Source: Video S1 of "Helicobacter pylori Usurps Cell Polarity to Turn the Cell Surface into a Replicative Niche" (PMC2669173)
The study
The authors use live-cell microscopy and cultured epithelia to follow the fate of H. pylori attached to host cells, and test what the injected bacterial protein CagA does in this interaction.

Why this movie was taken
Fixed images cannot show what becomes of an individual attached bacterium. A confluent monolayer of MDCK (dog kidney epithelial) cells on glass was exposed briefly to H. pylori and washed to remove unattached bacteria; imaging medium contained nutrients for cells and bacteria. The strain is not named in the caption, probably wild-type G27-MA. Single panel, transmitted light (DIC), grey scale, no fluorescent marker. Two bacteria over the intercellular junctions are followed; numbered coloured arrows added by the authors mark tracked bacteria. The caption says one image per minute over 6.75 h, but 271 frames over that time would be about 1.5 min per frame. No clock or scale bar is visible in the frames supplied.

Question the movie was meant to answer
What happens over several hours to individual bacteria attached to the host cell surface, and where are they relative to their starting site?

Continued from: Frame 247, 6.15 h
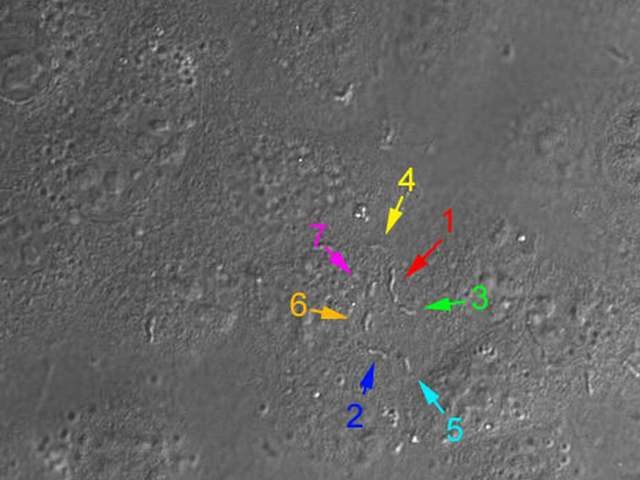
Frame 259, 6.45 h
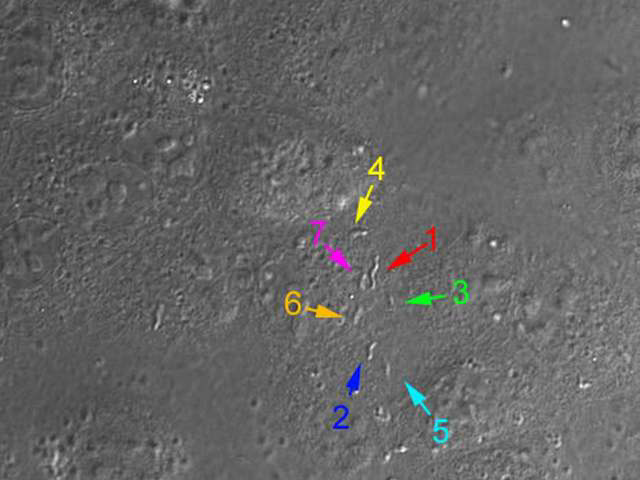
The microcolony is drawn closer together while its seven members stay attached, with no new division resolved. Bacteria 1, 3 and 5 shift toward 2, 6 and 7, and host granules beyond them move the same way while an untracked rod on the opposite side drifts slightly inward. This suggests local contraction of the host surface carrying the bacteria. The adjoining granular host cell also looks more compact and domed by 6.45 h; it may be contracting or rounding, as the earlier neighbours did before they split, though focus contributes.

Bacterium 2 swings from a flat arch at 6.25 h to steep by 6.40 h, probably on few contacts. Its neighbour 5 flattens until they nearly touch pole to pole at 6.25 h, then turns steep again within minutes. Bacterium 1 ends beside 7, still long, sinuous and without a gap; 3 becomes faint and short, perhaps tilted.

Nuclear outlines are visible while 1 and 2 are sharp, so my 6.15 h focus argument for a separate, apical height is weak.

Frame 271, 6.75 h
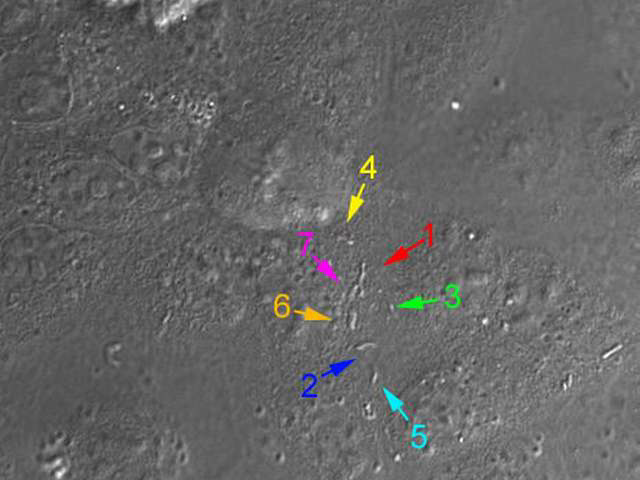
By the end, two attached founders have given rise to a seven-member microcolony still at its junctional site: founder 1's line as 1, 4 and 7, founder 2's as 2, 5, 3 and 6. Adhesion has therefore allowed repeated growth and division without dispersal, although whether the host feeds this growth, and whether CagA is needed, remains untested.

No new division is resolved. Bacterium 1 stays long beside 7, about 5.4 h after birth and as long as founder 1 was before splitting, so its division is markedly late or its septum is hidden. Bacterium 2 swings from steep to an almost flat arch by 6.60 h and then holds, while 6 stays steep, again suggesting individual pivoting. Bacteria 3 and 4 shrink to faint marks, probably through tilt or focus; uptake is not shown.

The granular host cell domes further behind a smooth margin, supporting contraction or rounding, perhaps before another host division. Far from the colony, an untracked rod appears at 6.50 h, drops out of view at times and turns, and a second, shorter one lies nearer; both may be loosely held or newly arrived bacteria.

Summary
*H. pylori* anchored, probably by adhesins, to an MDCK sheet can live there as a small, growing colony. The two founders began beside one another near a host junction (0.00 h). Founder 2 separated into 2 and 3 by 0.78 h, and founder 1 into 1 and 4 by 1.33 h. Second-generation divisions followed: 2 gave 5 by 3.75 h, 3 gave 6 between 4.12 and 4.35 h, and 4 gave 7 by about 5.70 h. The three complete cycles took roughly 3 to 4.4 h. Daughters often stayed pole to pole, then parted and pivoted, while host surface movements carried the group.

The host sheet stayed continuous but active. The cell on one side of the colony rounded and split in two at 1.25-1.50 h, and the cell on the other side lost its nucleoli, rounded and split at 1.65-2.65 h; both were very probably mitoses. The bacteria were carried several body lengths toward the first and back toward the second. Seven tracked bacteria remained clustered at 6.75 h. In other work, CagA helps *H. pylori* grow as microcolonies on the surface of polarized MDCK cells, even in medium that does not support free bacteria [PMC3093365]; nothing here reports its delivery or effect.

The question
Both attached bacteria survived, grew and divided repeatedly, and their progeny stayed together near the original junctional area as a seven-member microcolony. The movie answers this clearly for these two founders: compare 0.00, 1.80, 3.75, 4.35, 5.83 and 6.75 h. Position is answered only partly. The colony moved with the host surface, spread over several body lengths, and its junction was not continuously resolved. No swimming away, lysis or uptake was seen, but focus changes and lack of an outside-bacteria stain mean an extracellular location is not proven. One colony cannot show how common this is, whether the host supplies nutrients, or whether CagA is required.

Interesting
1. Siblings 1 and 4 were born together at about 1.33 h and looked alike in size, but 4 had divided by about 5.70 h while 1 showed no gap at 6.75 h, 5.4 h after birth, although it had reached the length of founder 1 before splitting. A hidden or delayed septum could explain this; slower growth may contribute. Confidence is moderate; test with membrane dye, septum reporters and many lineages.

2. Rods pivoted through large angles, sometimes reversing within minutes (about 4.5 h), without leaving. They may hold on by few contacts, turned by flagella or host membrane. Pivoting is well supported, its cause is not; compare non-motile and adhesin mutants, and host actomyosin inhibition.

3. The bacteria stayed attached while the cells on both sides of them rounded and split in turn (1.25-1.50 and about 2.0-2.65 h). Colonies may therefore survive host division and be passed to daughters, and rounding neighbours may pull the colony to and fro; MDCK cells do push on their neighbours as they round for mitosis [PMC4696517]. Retention is clear, mitosis very probable, the pull a guess; test with histone and junction markers, comparing wild-type and CagA-deficient bacteria.

